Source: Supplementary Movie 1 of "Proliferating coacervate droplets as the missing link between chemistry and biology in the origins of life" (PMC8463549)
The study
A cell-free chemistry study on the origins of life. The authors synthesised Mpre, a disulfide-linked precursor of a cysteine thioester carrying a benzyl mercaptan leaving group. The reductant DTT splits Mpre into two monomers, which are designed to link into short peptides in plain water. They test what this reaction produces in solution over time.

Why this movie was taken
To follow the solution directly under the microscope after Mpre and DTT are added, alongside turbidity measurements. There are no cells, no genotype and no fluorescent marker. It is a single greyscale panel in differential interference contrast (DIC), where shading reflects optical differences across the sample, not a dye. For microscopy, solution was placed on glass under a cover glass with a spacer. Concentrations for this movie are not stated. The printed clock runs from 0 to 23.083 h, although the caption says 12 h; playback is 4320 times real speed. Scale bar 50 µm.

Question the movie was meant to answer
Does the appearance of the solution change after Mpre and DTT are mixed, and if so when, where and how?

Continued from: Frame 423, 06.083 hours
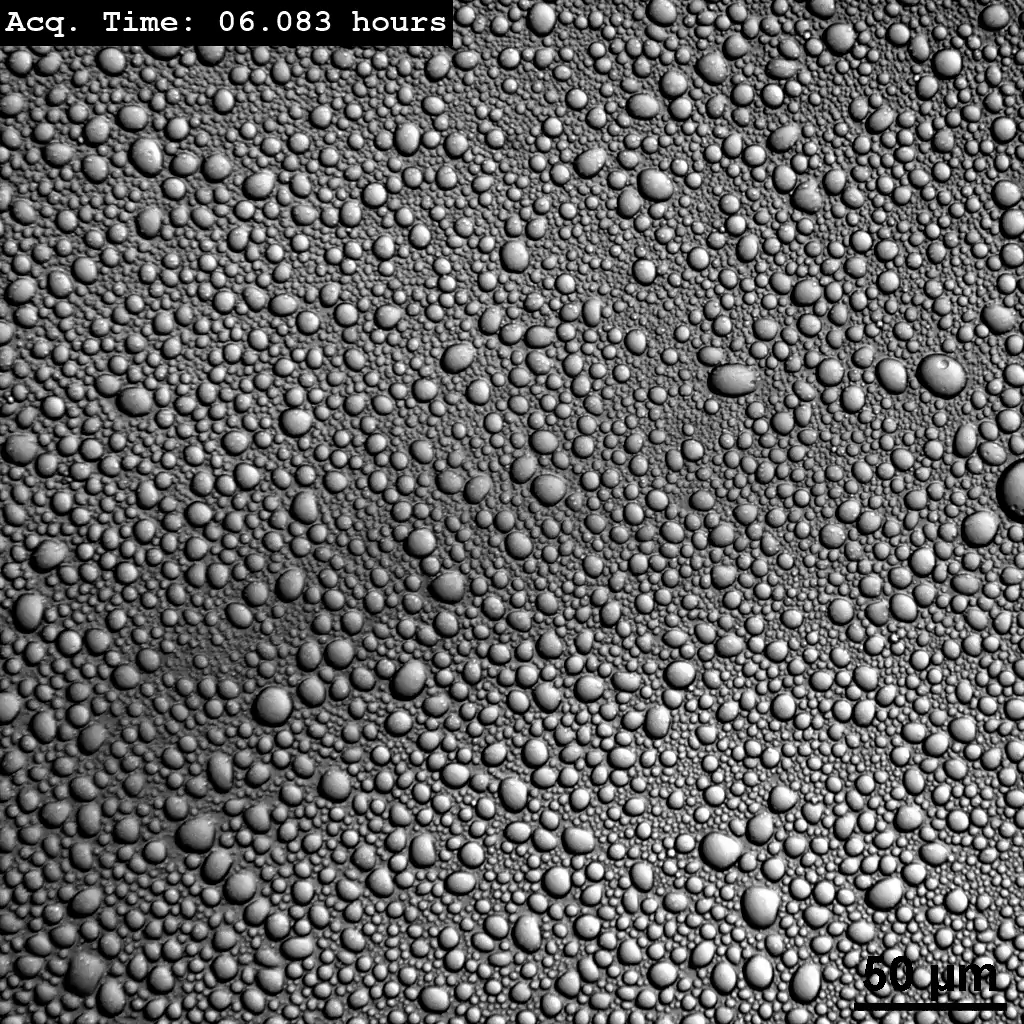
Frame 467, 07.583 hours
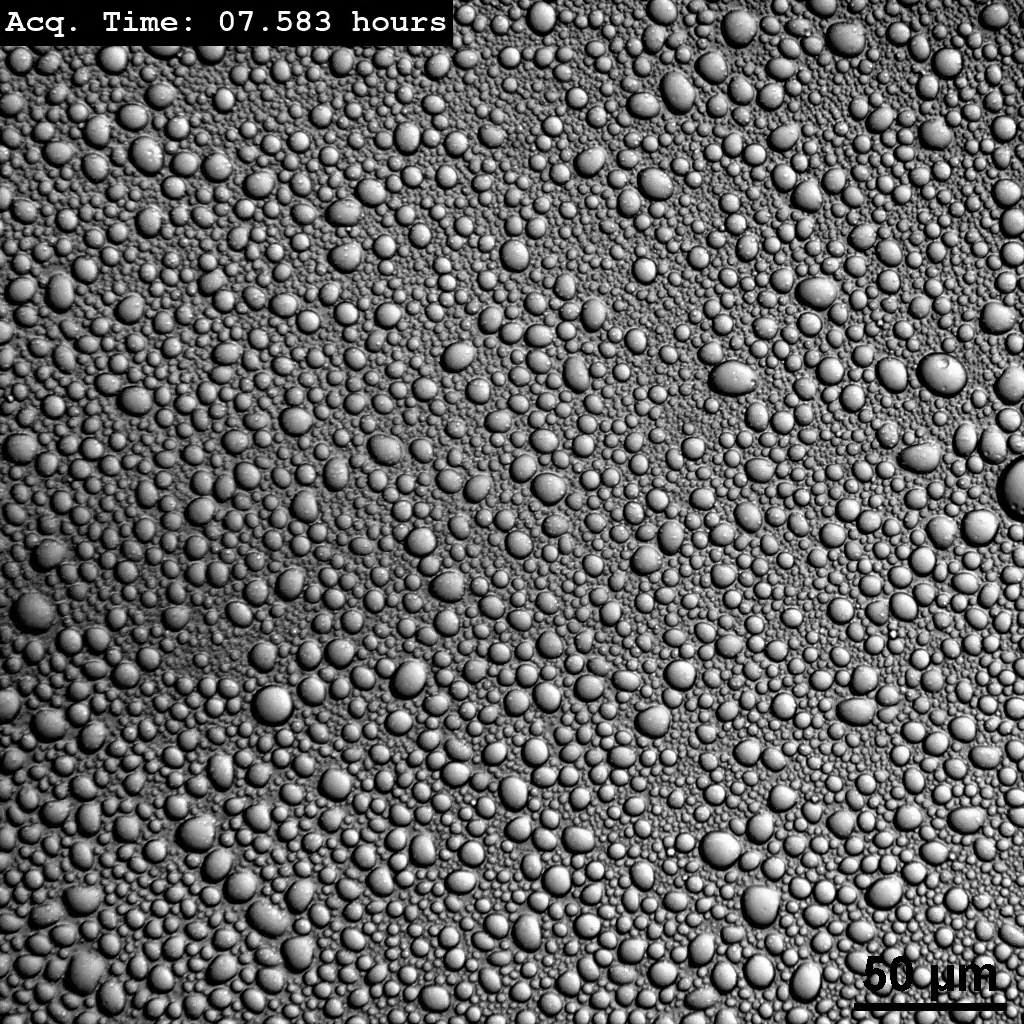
Fusion keeps concentrating the second phase, and the droplets remain liquid enough to merge and change shape. By 7.083 h a cluster near the right edge had given way to one oval about 14 by 10 µm, and neighbours in the upper right had become a body about 13 µm wide. Later, the tall oval at the left edge widened abruptly to about 13 µm and rounded up. As before, settling droplets may have contributed.

Relaxation after merging also continues. Toward the lower right, a pointed droplet became nearly round without obvious enlargement, which fits surface tension overcoming edge pinning. The pitted droplet keeps its outline, but a second, smaller dark mark now lies near its edge opposite the old pit. It was not apparent at 6.083 h, so a new inclusion may be forming there.

The tiny specks and flatter relief faded by 6.583 h and are prominent again at 7.583 h. That points to focus-dependent visibility of inclusions or attached particles, and weakens any reading of progressive solidification. Fine droplets still fill the gaps, so coarsening is incomplete, and none of it requires continuing ligation.

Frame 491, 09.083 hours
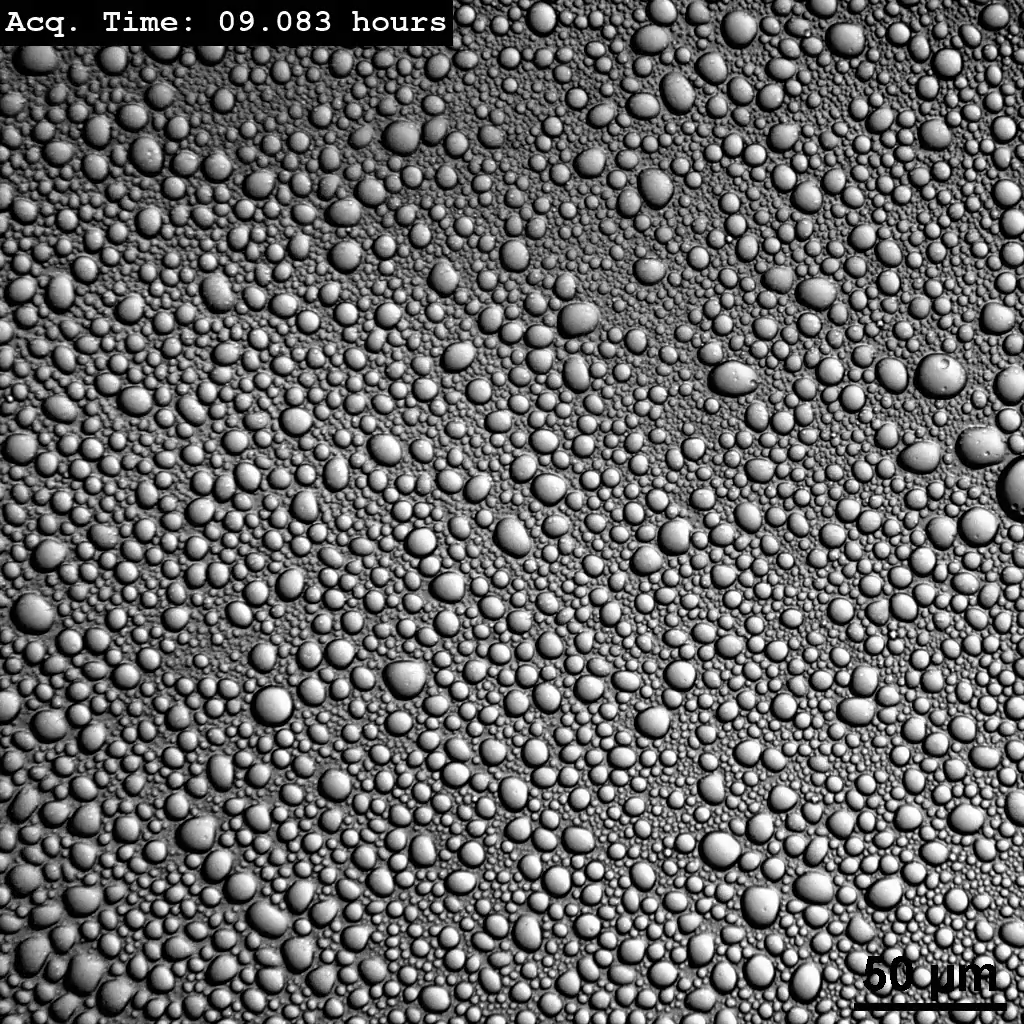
Fusion continues to coarsen the layer, while wetting of the glass controls the shapes it leaves. Near the right edge, two touching droplets had become one oval about 16 by 13 µm by 8.083 h. Ovals about 13 µm long also replaced neighbours above centre and in the lower right by then; similar bodies appeared near the upper centre and just left of centre by 9.083 h. Views this sparse cannot tell neighbour fusion from a settling droplet.

Small dark marks are now visible inside several large droplets. They lie in the new 16 by 13 µm oval and in the middle of the older fused oval right of centre, whose interior was smooth in the equally sharp view at 5.583 h. The latter is hard to explain by merging, so inclusions are probably forming inside existing droplets.

Toward the lower left, a droplet had widened to about 14 µm and become flat-topped by 8.083 h, then kept that outline for an hour. Since its liquid evidently moved to make that shape, a pinned edge explains it better than solidification, though very viscous liquid remains possible. The number of fine droplets has nearly levelled off, so the earlier loss has slowed. Continued ligation is not shown.

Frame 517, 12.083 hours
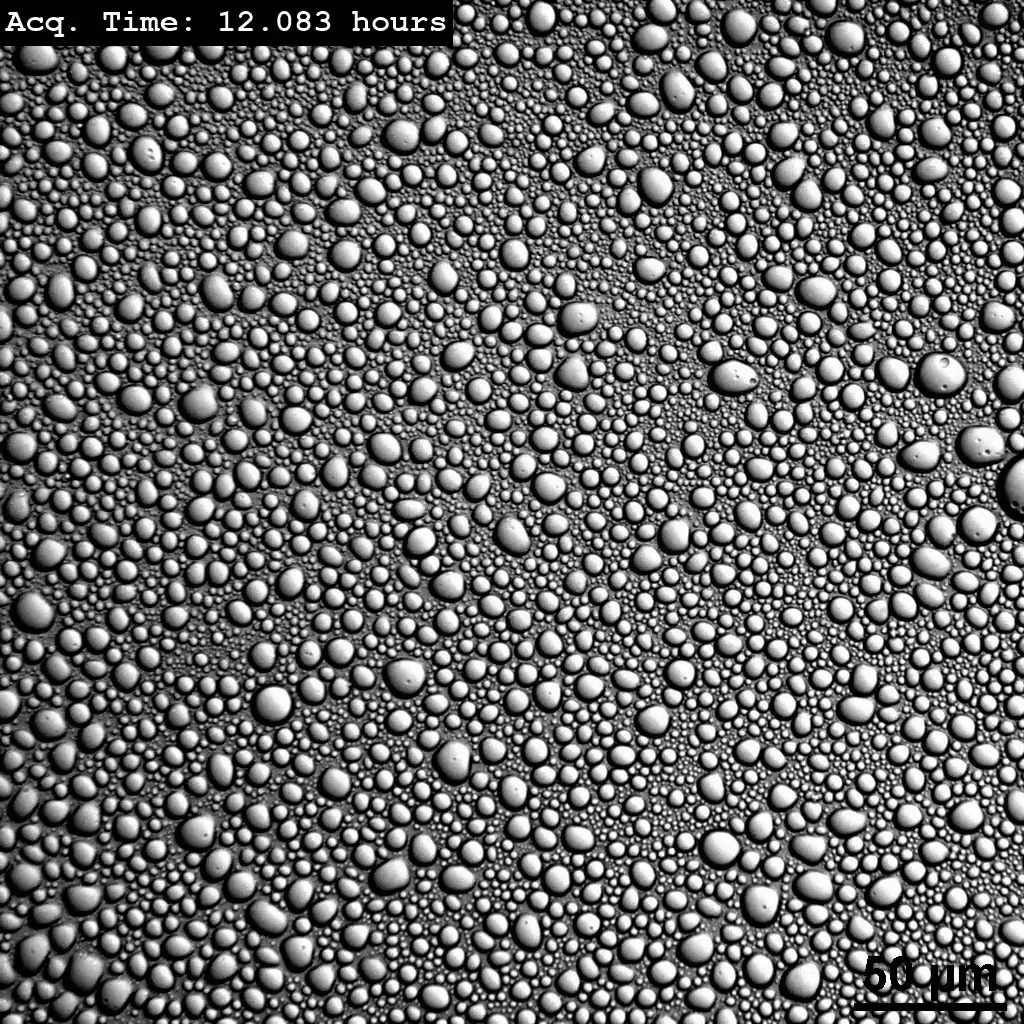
The second phase is still liquid twelve hours on and coarsens by occasional, local fusion, while most droplets stay pinned. By 10.083 h a droplet above centre had widened into a rounded triangle about 11 µm across, and an oval about 13 µm long lay toward the right. Below centre, three adjoining large droplets present at 9.083 h had given way to one of about 14 by 12 µm, so neighbours rather than a late arrival supplied it. All three then changed little, again a jump and then a plateau. Left of centre, a cluster gave way to one larger body by 11.083 h, and another appeared farther up by 12.083 h.

The dark marks inside large droplets become clearer and more numerous. One appears in the newly fused droplet below centre and darkens by 12.083 h, while in the upper left small dark marks replace one droplet's bright specks. Focus affects their look, but several sharpen from 10.083 h at similar focus, so inclusions are probably growing. In other droplets, of DNA, pockets of dilute liquid (vacuoles) appear and enlarge when enzymes cut the DNA (PMC10275875); here their content is unknown.

The pitted droplet stays near its earlier size and fine droplets still fill the gaps. Nothing here requires new peptide.

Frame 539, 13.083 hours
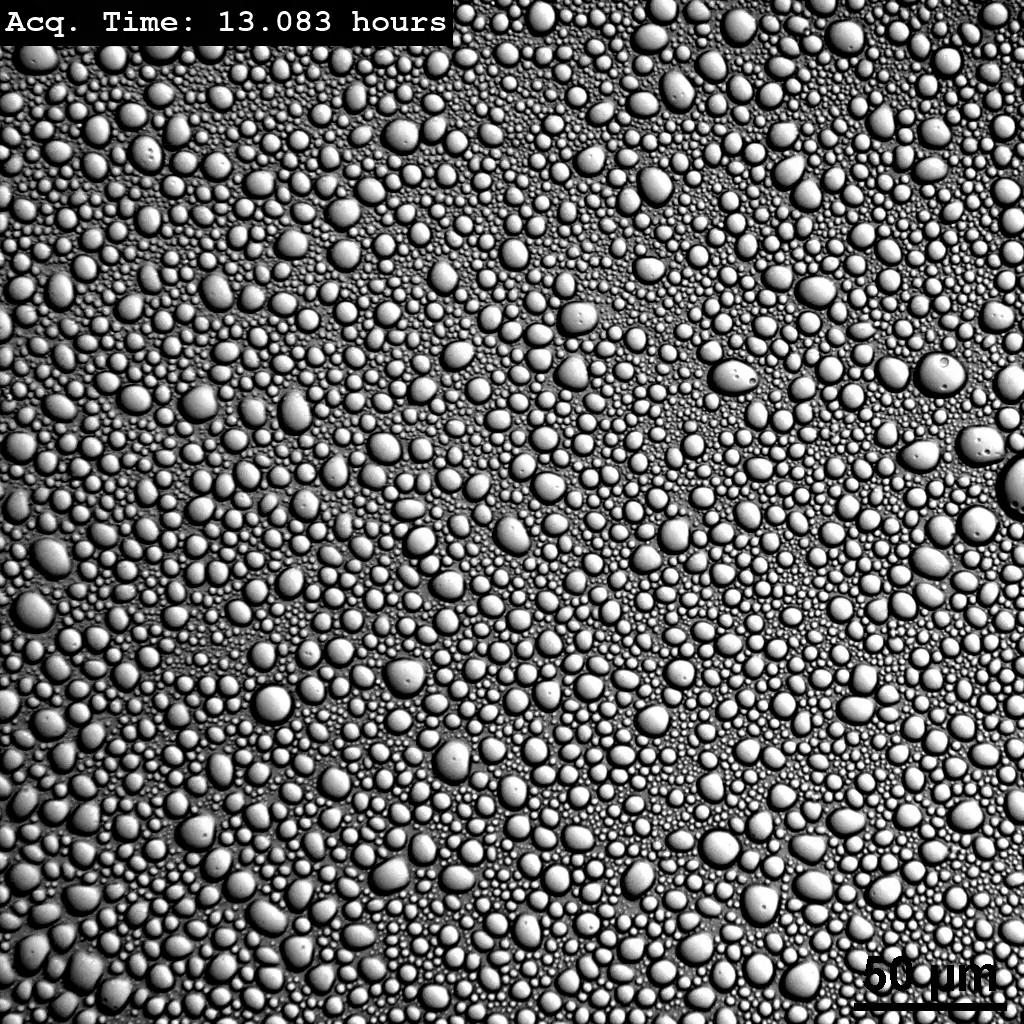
The second phase remains fluid at thirteen hours, but its coarsening is now confined to a handful of sites among many hundreds of pinned droplets. Left of centre, a round droplet of about 10 µm has become a tall oval roughly 15 by 10 µm, covering the space where smaller droplets sat just above it. Near the left edge, another has widened to about 14 µm, and smaller ovals have replaced neighbours in the upper left and right of the lower centre. Smooth ground beside the last of these looks like glass vacated as the liquid drew together.

Each change falls between two hourly views, so fusion is inferred and late settling cannot be excluded. Fusion is probably slow because pinned droplets rarely move into contact, and the thin water film between neighbours must drain before they join. The outline of the pitted droplet and the number of fine droplets hardly change, so at this stage there is little sign of ripening. The dark marks inside several large droplets persist and some are larger than an hour before, which supports real, slowly growing inclusions. None of this requires new peptide.

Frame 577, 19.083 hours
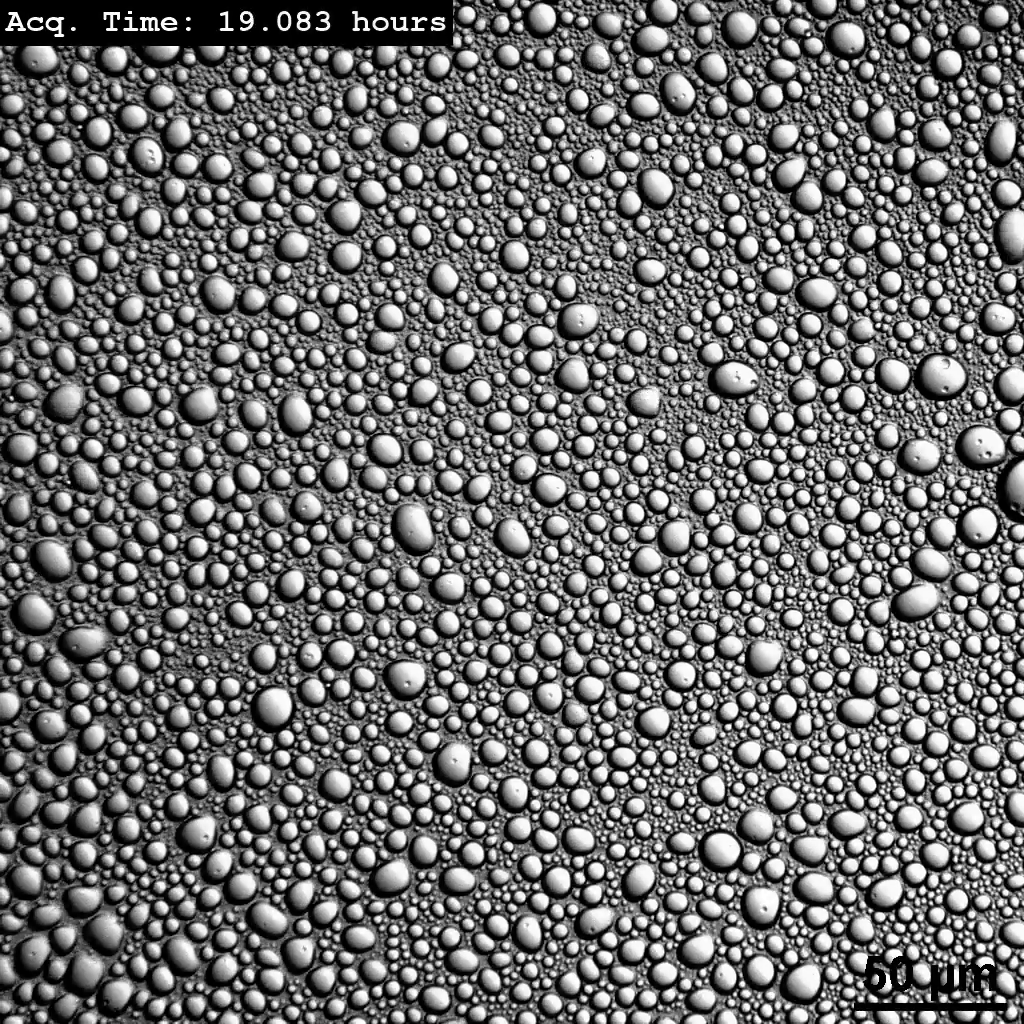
The second phase is still liquid at nineteen hours, and the layer now offers one of its clearest signs of fusion. Toward the lower right, several small droplets gave way by 17.083 h to a single heart-shaped droplet about 10 µm across, and by 19.083 h its notch had nearly smoothed out. Surface tension would do this to two droplets that had just joined, though viscous liquid or an edge pinned to the glass probably slows the rounding.

Elsewhere, neighbours just left of centre had become one oval about 17 by 12 µm by 17.083 h, and a long-adjacent pair toward the right edge had become one of about 15 by 12 µm. Both then held their size. Larger bodies also appeared along the right edge and at the left by 19.083 h, where late settling remains possible.

Inside the large droplets the dark inclusions have kept growing: the mark near the lower edge of the pitted droplet and the ones in the fused ovals are plainly larger than at 13 h. The outlines of most pinned droplets barely change and fine carpet survives in the gaps, so ripening between droplets now looks weak. Fluidity does not show that ligation continues.

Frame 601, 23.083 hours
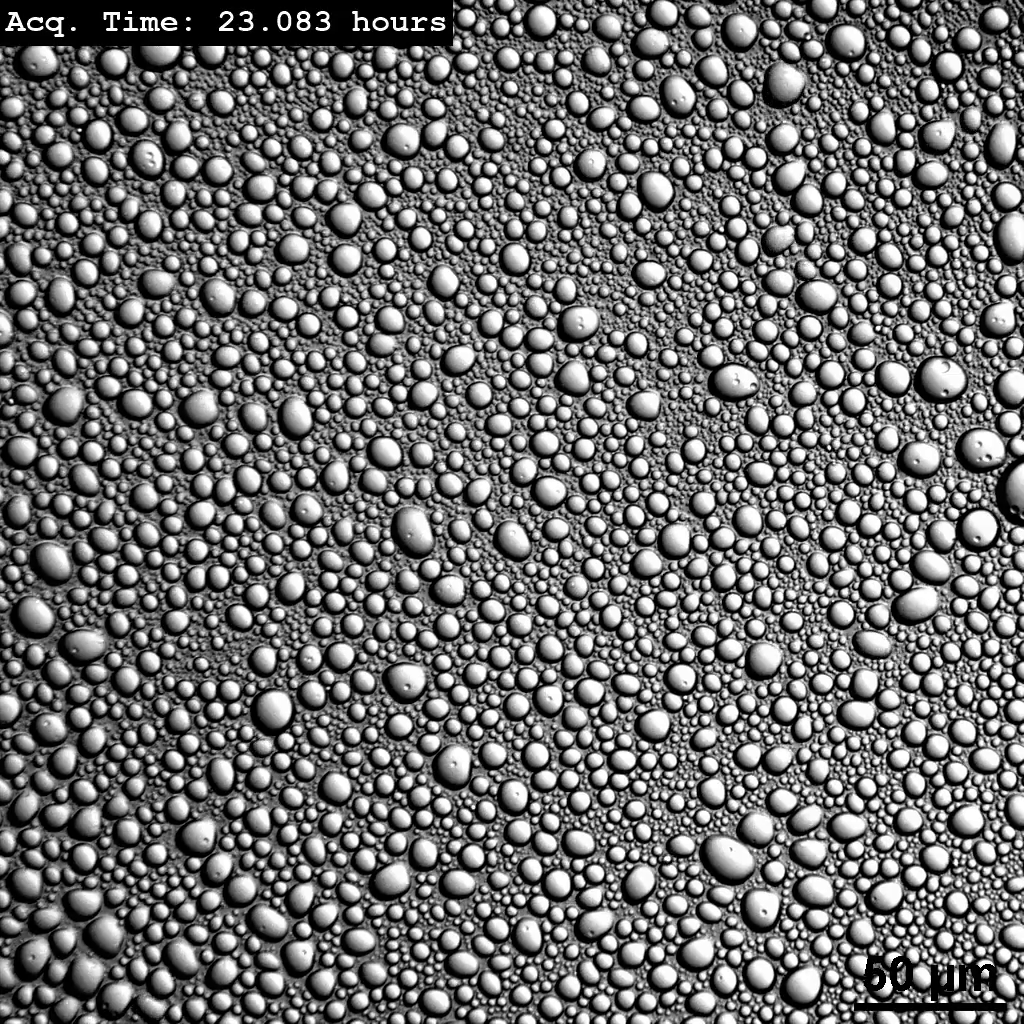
The second phase remains fluid at 23 hours, when the movie ends, and still coarsens through rare, abrupt enlargements. In the lower right, a round droplet of about 13 µm had become a tilted oval roughly 18 by 15 µm by 21.083 h, then barely changed. Its adjoining upper-right neighbour stays separate, but the droplet of about 6-7 µm at its lower right is gone and the oval now reaches over that place, so fusion with it is the best explanation, perhaps with other small neighbours. Another oval, about 12 µm long, had replaced smaller droplets farther up and right by 21.083 h. Near the top right, a droplet about 13 µm wide appeared by 23.083 h beside newly smooth ground, which fits nearby liquid being gathered in.

Most droplets, including the pitted one, keep their places and sizes, and fine droplets persist between them. Many large droplets now hold distinct inclusions that slowly enlarged over the preceding hours, so the liquid is not uniform inside. Pinning and slow drainage of the water between neighbours probably hold the layer far from a single merged phase. The movie establishes rapid, lasting liquid phase separation, but not the droplets' chemistry or whether ligation continues.

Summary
In this cell-free system, DTT should split Mpre into monomers that ligate into short peptides and release benzyl mercaptan. Either product could exceed its solubility and form a second phase, but DIC cannot identify it. At clock zero the solution was mostly uniform, with a few scattered bodies. A faint grain covered the field about a minute later, and by 0.183 h a dense carpet of 1-2 µm bodies lay on the glass, some in straight rows.

Larger droplets then settled from above, fastest between about 0.45 and 0.9 h at roughly 20 a minute in the field, and falling to two or three a minute by 2 h. From about 0.6 h the carpet itself coarsened: droplets of all sizes fell roughly fourfold, from about 35 to 9 per 100 µm², by 6.5 h, and then almost levelled off. Neighbours gave way to single ovals, some of which rounded up, as expected of a liquid driven by surface tension. Large droplets grew mainly in jumps followed by plateaus, probably fusion: the pitted droplet went from 9 to about 16 µm by 4.250 h as its neighbours vanished. Such jumps became rare but continued to 23.083 h. From about 8 h, small inclusions appeared inside several large droplets and slowly grew.

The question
Yes, the solution's appearance changes, and the movie answers when, where and how clearly for this sample. Comparing 0.000 h with 0.016, 0.083 and 0.183 h shows separation beginning within about a minute. The 0.450 and 2.583 h frames show droplets filling in across the whole field, and 7.583 and 23.083 h show continued coarsening into larger, mostly rounded droplets. The view is mainly of the layer on the glass, so the bulk solution is sampled only through shadows and arrivals.

Cause is answered only partly. No Mpre-only or DTT-only control is shown, a few bodies were already present at zero, and nothing reports peptide formation. Sparse late frames leave most mergers inferred, and the early loss of small droplets could be fusion, ripening or both.

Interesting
First, the early rows of droplets (0.183 to 0.450 h) suggest that scratches or chemical tracks on the glass seed or trap the new phase. I am fairly sure of the alignment, less of its cause. Compare coated, deliberately scratched and mineral surfaces, and image the bulk solution too.

Second, droplets develop internal compartments. The old pit survived two fusions, and new marks, absent in the sharp 5.583 h view of some droplets, were clear by 10.083 h and in several roughly two to three times larger in area by 17-23 h. They could be pockets of water, as vacuoles are in enzyme-treated DNA droplets (PMC10275875), a third phase, or solid particles taken in. I am fairly sure that they grow, but not what they are, and focus alters their look. Use z-stacks, water-soluble and hydrophobic dyes, and Raman mapping.

Third, touching droplets can stay separate for an hour or more, and after the early losses fine droplets survive to 23.083 h with little further change. Pinning, slow film drainage or a peptide-rich interfacial skin could explain this. I am moderately sure of the behaviour. Measure fusion of suspended droplets with optical tweezers, and exchange between them with labelled peptide and photobleaching.

